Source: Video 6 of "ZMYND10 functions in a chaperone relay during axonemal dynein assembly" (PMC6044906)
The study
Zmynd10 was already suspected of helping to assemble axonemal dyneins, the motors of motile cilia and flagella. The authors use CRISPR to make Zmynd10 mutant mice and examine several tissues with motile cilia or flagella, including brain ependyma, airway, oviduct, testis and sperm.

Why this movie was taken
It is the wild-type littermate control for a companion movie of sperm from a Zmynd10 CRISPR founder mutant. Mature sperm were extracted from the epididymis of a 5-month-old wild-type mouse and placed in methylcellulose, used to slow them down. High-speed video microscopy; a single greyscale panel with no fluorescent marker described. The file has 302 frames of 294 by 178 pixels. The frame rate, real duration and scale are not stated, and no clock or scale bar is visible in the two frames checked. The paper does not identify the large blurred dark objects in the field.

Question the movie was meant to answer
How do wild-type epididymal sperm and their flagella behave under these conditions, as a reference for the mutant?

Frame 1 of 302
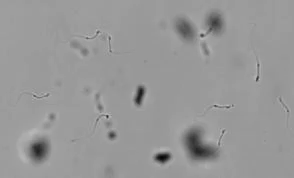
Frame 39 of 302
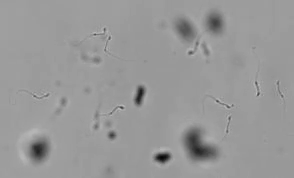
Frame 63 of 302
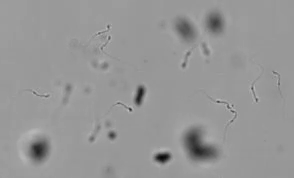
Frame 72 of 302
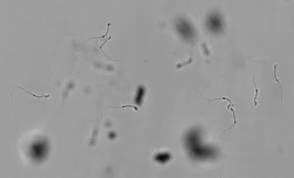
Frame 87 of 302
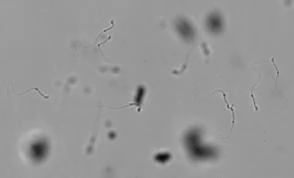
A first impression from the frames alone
Head-held sperm all turn about their heads in the same sense. Seen: with the head nearly still, the body of each of these cells turns clockwise as displayed. By eye, the kinked cell turns about 225 degrees and the upper cell of the pair about 100 (midpiece pointing left of its head at first, above it later). The leftmost turns only about 30-40, its tail drifting from level to upward, and the central sperm about 90 between 199 and 302. The notes described rotation only for the kinked cell and a turn for the central one. The lower cell of the pair, which docked on its neighbour, barely turns and perhaps drifts the other way. Known: notes cite work in which head-tethered mouse sperm spin. Inference: the cells may attach by the same face of the asymmetric head, or a shared chirality of the axonemal beat may set the turning sense. Four cells could agree by chance.

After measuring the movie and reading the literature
Head-held mouse sperm turning follows hook side
Four of five wild-type mouse sperm held by the head turned clockwise, while two free swimmers beside them curved the other way; in most of the few cells where it could be read, the turning sense matched the side to which the sperm's hooked head pointed, a link already published in 2014.

Four of the five in-focus sperm held by the head turn clockwise; the fifth does not. The kinked cell turns steadily through about 230 degrees, the upper pair cell about 120, the leftmost about 42 (slowing), and the central cell about 70-80 after it stops near frame 200. Each confidence interval excludes zero, and debris is fixed to 0.05 px. The lower pair cell swings counterclockwise while docking, then holds. "All turn in the same sense" is therefore too strong.

Free swimmers in the field curve both ways: two counterclockwise (46 and 55 degrees), one clockwise (35). A single beat chirality imposed on every cell does not fit, although it is not excluded for held cells alone.

The reader's other idea, a shared head face, can be partly tested by the hook. What counts against it comes first. The central held cell turns clockwise but its blurred head leans weakly right under every setting tried. The far-right swimmer scores null. No held cell with a clear right hook was seen spinning freely, and no cell flipped side and sense. The docked cell's score also changes sign on docking, where its neighbour contaminates the window.

For it: the kinked, leftmost and upper pair cells hook to their left and turn clockwise; the two counterclockwise swimmers hook right, as does the lower pair cell before docking, although its own turn before contact is slight. That is 6 of 8 cells, or 5 of 7 without the docking cell. With all cells kept, a permutation test gives p=0.018, or 0.048 without it. The hook is only 2-3 px and the test was designed after looking.

The link is in print. Babcock and colleagues (PMC4354980) found that tethered mouse sperm spin counterclockwise with the right cheek down and clockwise with the left, as free circlers do in more than 50 cells; PMC6023239 repeats it. Here I see hook side, not cheek: mirroring and attachment surface are unstated. The beat bias behind the rule is untested in this movie.

Body shape is the main rival. The kinked cell's bend and the central cell's curved midpiece would each push clockwise (inference), and this would account for the central cell that the hook does not.

The source paper plots tracks on this field, including a loop at the kinked cell, without comment (Figure 1 supplement 2C); Figure 1 shows no sperm motility. The mutant movie offers no comparable cell.

Verdict: four real turns, an overstated generalisation, and a probable known cause. Only the methylcellulose and kinked-cell setting is left as new.

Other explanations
1. Body geometry: the kinked cell's roughly right-angle bend, and the central cell's curved midpiece, would give off-axis thrust turning each clockwise (inference; no force model run). It would explain the central cell, which the hook rule does not. It fits the leftmost cell poorly, since its midpiece swings both ways each beat. As the main cause in at least two of the four: about 25%.
2. One fixed beat chirality for every cell. Against: 2 of 3 free swimmers curve counterclockwise in the same view. Not excluded for held cells only, because no held cell spins freely counterclockwise. About 5%.
3. Chance. Four independent cells agree in sense 1 time in 8, and they were chosen after looking; the hook sorting is p=0.018 to 0.048, also post hoc. About 10%.
4. Drift, fluid swirl or tracking error. Against: debris fixed to 0.05 px; swimmers curve both ways. Under 2%.
5. Second-harmonic beat asymmetry as in human sperm (PMC5680276): a possible mechanism, untested here.

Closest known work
PMC4354980 (Babcock 2014; opened, passages; its figures and movies not seen): nearest. Mouse epididymal sperm tethered at the head base spin, counterclockwise in right-cheek and clockwise in left-cheek orientation; one tethered cell flips both together; same rule in over 50 free circlers. Same: head-held spinning and its dependence on head side. Differs: here methylcellulose, hook side rather than assigned cheek, 8 cells, one kinked.
PMC6023239 (opened, passages): repeats the rule, names dorsal acrosome and ventral spur, shows tethered mouse sperm pivoting at the head.
PMC5680276 (opened, passages): human sperm rotate about a head tether by second-harmonic beating; no hook.
PMC11584178 (opened, passages): hook as pivot and anchor in the mouse uterus; no spinning sense.
PMC8159377 (not opened; search opening only): energetics of tethered mouse sperm.
Left as new: only the methylcellulose and kinked-cell setting.

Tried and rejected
- My first count, "six of six readable cells", is withdrawn: it dropped the null and the adverse cell after seeing their scores. The count is 6 of 8.
- First pair tracking let the upper head jump to its neighbour; redone with a fixed anchor.
- Docked lower-cell hook score (left in 94% of frames, a check, opposite to its pre-dock score) not used: neighbour head and debris lie in the window. It is recorded as contrary.
- Upper pair score rechecked with debris masked: stays left, but weak (+0.23) before frame 50; neighbour's head not masked afterwards.
- Central score stayed right-leaning under all four settings (-0.07 to -0.21).
- Field drift excluded. Out-of-focus swimmers not tracked. One script failed part-way and was replaced.
- No real speeds: frame rate not stated.

